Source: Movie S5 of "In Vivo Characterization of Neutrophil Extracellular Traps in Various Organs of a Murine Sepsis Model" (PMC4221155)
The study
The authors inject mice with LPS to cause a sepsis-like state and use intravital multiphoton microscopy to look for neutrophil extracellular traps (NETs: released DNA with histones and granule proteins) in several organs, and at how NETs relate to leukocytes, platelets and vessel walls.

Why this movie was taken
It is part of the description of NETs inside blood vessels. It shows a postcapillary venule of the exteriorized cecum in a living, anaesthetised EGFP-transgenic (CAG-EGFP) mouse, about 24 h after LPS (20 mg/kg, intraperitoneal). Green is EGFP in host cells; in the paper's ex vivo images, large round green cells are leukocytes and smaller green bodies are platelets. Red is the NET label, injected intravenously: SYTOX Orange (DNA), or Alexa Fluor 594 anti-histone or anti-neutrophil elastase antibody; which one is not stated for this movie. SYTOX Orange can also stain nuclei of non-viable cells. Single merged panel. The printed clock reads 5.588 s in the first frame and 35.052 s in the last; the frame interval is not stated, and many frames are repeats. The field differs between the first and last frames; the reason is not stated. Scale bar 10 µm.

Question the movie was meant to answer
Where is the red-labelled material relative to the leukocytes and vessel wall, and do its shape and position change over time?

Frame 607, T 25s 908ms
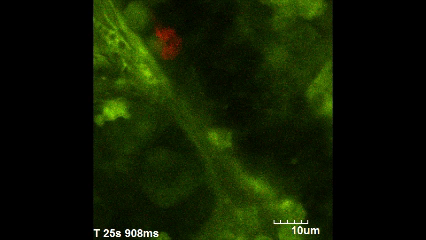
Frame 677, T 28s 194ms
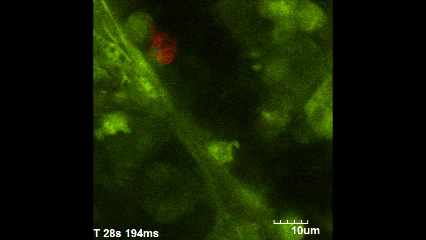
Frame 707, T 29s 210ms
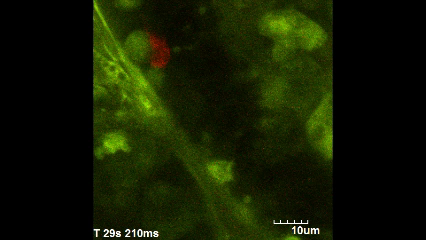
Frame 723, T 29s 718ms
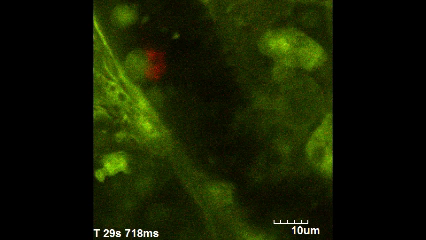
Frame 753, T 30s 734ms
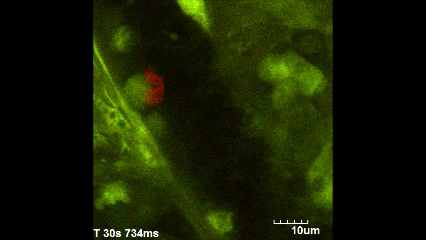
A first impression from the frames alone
The labelled body seems to pass from one adherent leukocyte to the next by briefly bridging both, and its clefts face those cells. Seen: from about 25 to 27.5 s the wall-facing notch of the body contains a faint EGFP haze. By 28.9-29.2 s a faint leukocyte is uncovered close to that site. At 28.2 s the body shows two lobes while lying against both this cell and the uppermost leukocyte. By 29.2 s it is a crescent against the uppermost leukocyte only. Inference: the cleft and two lobes may be impressions of two neighbouring cells rather than nuclear lobes, so the material would be soft and handed along by forming a new contact before losing the old one. The notes treat the cleft mainly as chromatin texture or lobed nucleus. Changing depth could mimic the sequence, and contact does not prove binding.

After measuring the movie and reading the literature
Red-labelled body creeps past two stuck white cells
In one venule of a septic mouse, a single compact red-labelled body, either a NET clump or a dead cell, creeps over one stuck white cell and in the flat image overlaps the next for about 1.5 seconds before clearing the first; whether it binds to or is shaped by these cells is untested.

This is one event: one body, two adherent leukocytes, one movie. Depth, binding and the identity of the label cannot be tested in the file. Within those limits, the passage from one cell to the next is seen; the claim that the clefts are imprints of both cells is not supported, although some deformation at the second cell is.

I registered the distinct images (0.254 s apart) to the vessel wall. The wall patch correlates at 0.97-0.99 in most images, dipping to 0.90 and 0.85 at two, so a focal change is an unlikely main cause. The field is panned from about 28 s, so speeds there are approximate.

Both leukocytes stay put and the body moves, in the direction of the one free leukocyte that I could track. The lower leukocyte is not new when uncovered: it is the bright wall cell of the first 17 s, dimmed by a focal change. The body lies over it in projection from about 25 to 28.5 s. Contact with the upper cell starts near 27.7 s, and overlap with the lower ends near 29.2 s. Speed is 0.6-0.95 um/s over the lower cell, about 3-4.5 during the transfer and about 0.6 beside the upper cell. But the slowest stretch, 0.41 um/s, came before the lower cell was reached, so slowing is not specific to contact.

The cleft evidence is mixed. The boundary notch stayed at 165-190 degrees in 45 of 49 printed images while the direction to the lower cell swung by over 100 degrees, and the leading protrusion stayed at 105-125 degrees: the body does not turn in the image plane. Its earlier shape, moved unrotated to the upper cell, overlaps that cell about as little as the real late shape (89 against 84 px; disc 144, shape turned 90 degrees 187). So a notch existed before the upper cell was met. Against a rigid body, solidity fell from 0.927 to 0.876 and the largest concavity grew about threefold. The internal dark sector also faced the lower cell in 8 of 8 printed images (593-677), then the upper. Moulding at the upper cell stays possible, about 0.3.

The body may be cell-free NET or a dying neutrophil; SYTOX Orange marks non-viable nuclei. The paper reports release, flow and distant arrest, not this passage. The nearest other paper opened describes stop-and-go neutrophil rolling with tethers and slings. Five other movies, sampled, gave no fair comparison. Interest is modest.

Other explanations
1. Soft body moulded in turn by both cells and handed on by binding (first reader): moulding at U about 0.3, moulding by both plus binding about 0.1. For: notch deepening, internal dark sector moving from about 215 to 175 deg at 683-691, shared contact. Against: boundary notch already at about 170 deg before U and not following L (rho -0.48 with L, -0.21 with U); the body lies over L in projection rather than beside it.
2. Identity: dying neutrophil with lobed nucleus, about 0.4, against cell-free NET. For: compact, persistent lobes, SYTOX stains non-viable nuclei. Against: leading wisp; no green rim seen around it. Compatible with the best reading.
3. Steric or flow slowing without adhesion, about 0.4; not separable from weak adhesion.
4. Focus change, about 0.1 for 585-723: wall patch stays correlated, with dips to 0.90 and 0.85. The body's own height could change.
5. Panning makes the jump, about 0.1 for its existence, since the relation to U and L is read within single images; the speed itself is uncertain.
6. Green bleed-through makes the notch, about 0.1: red/green is 0.67-0.70 in red-free cells and tissue, and coefficients 0.5-0.9 give similar angles; with coefficient 0 the trough differs in many images before 593.

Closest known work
PMC4221155 (opened, source): same movie; NET leaves a leukocyte, flows and is arrested downstream. New here is only the timed, registered passage past two further leukocytes.
PMC4928115 (opened, passages): neutrophils rolling on P-selectin carry rear tethers and leading slings and jump forward when a tether breaks; similar stop-and-go movement and leading strand, but live single cells in a chamber.
PMC8230032 (not opened): review of neutrophil tethers.
PMC5820395 (opened by keyword, no matching passage): L-selectin review, no evidence taken.
PMC11985419 (not opened): Mac-1 blockade and NET formation in LPS sepsis.
Capture of leukocytes by already adherent leukocytes is recalled, not verified in an opened paper.

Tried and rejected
Turning of the body in the image plane: rejected by the protrusion angle. Boundary notch centred on the nearest cell: not supported (slope 0.07 with L). Slowing only at cells: not supported; the slowest stretch, 0.41 um/s at 249-333, was about 7.6 um from L's centre, and speed also varied (2.9, 1.1, 2.2 um/s) before L was reached. Constant shape over the whole movie: rejected; mask area ranges from 313 to about 800 px across the file, including a focal change.
Weak or failed measurements: platelet cross-correlation for flow (peak 0,-3 px) not used; flow direction rests on 1 leukocyte track by maximum brightness with a few jumps. Automatic disc fits to U hit search limits, so fixed discs were used. Lower-patch registration failed after about 753 and the wall patch is weak at 767-775. Reverse shape test at L (134 actual, 148 late shape) is uninformative because of overlap. Fig. S1-S5 and three movies were not opened.

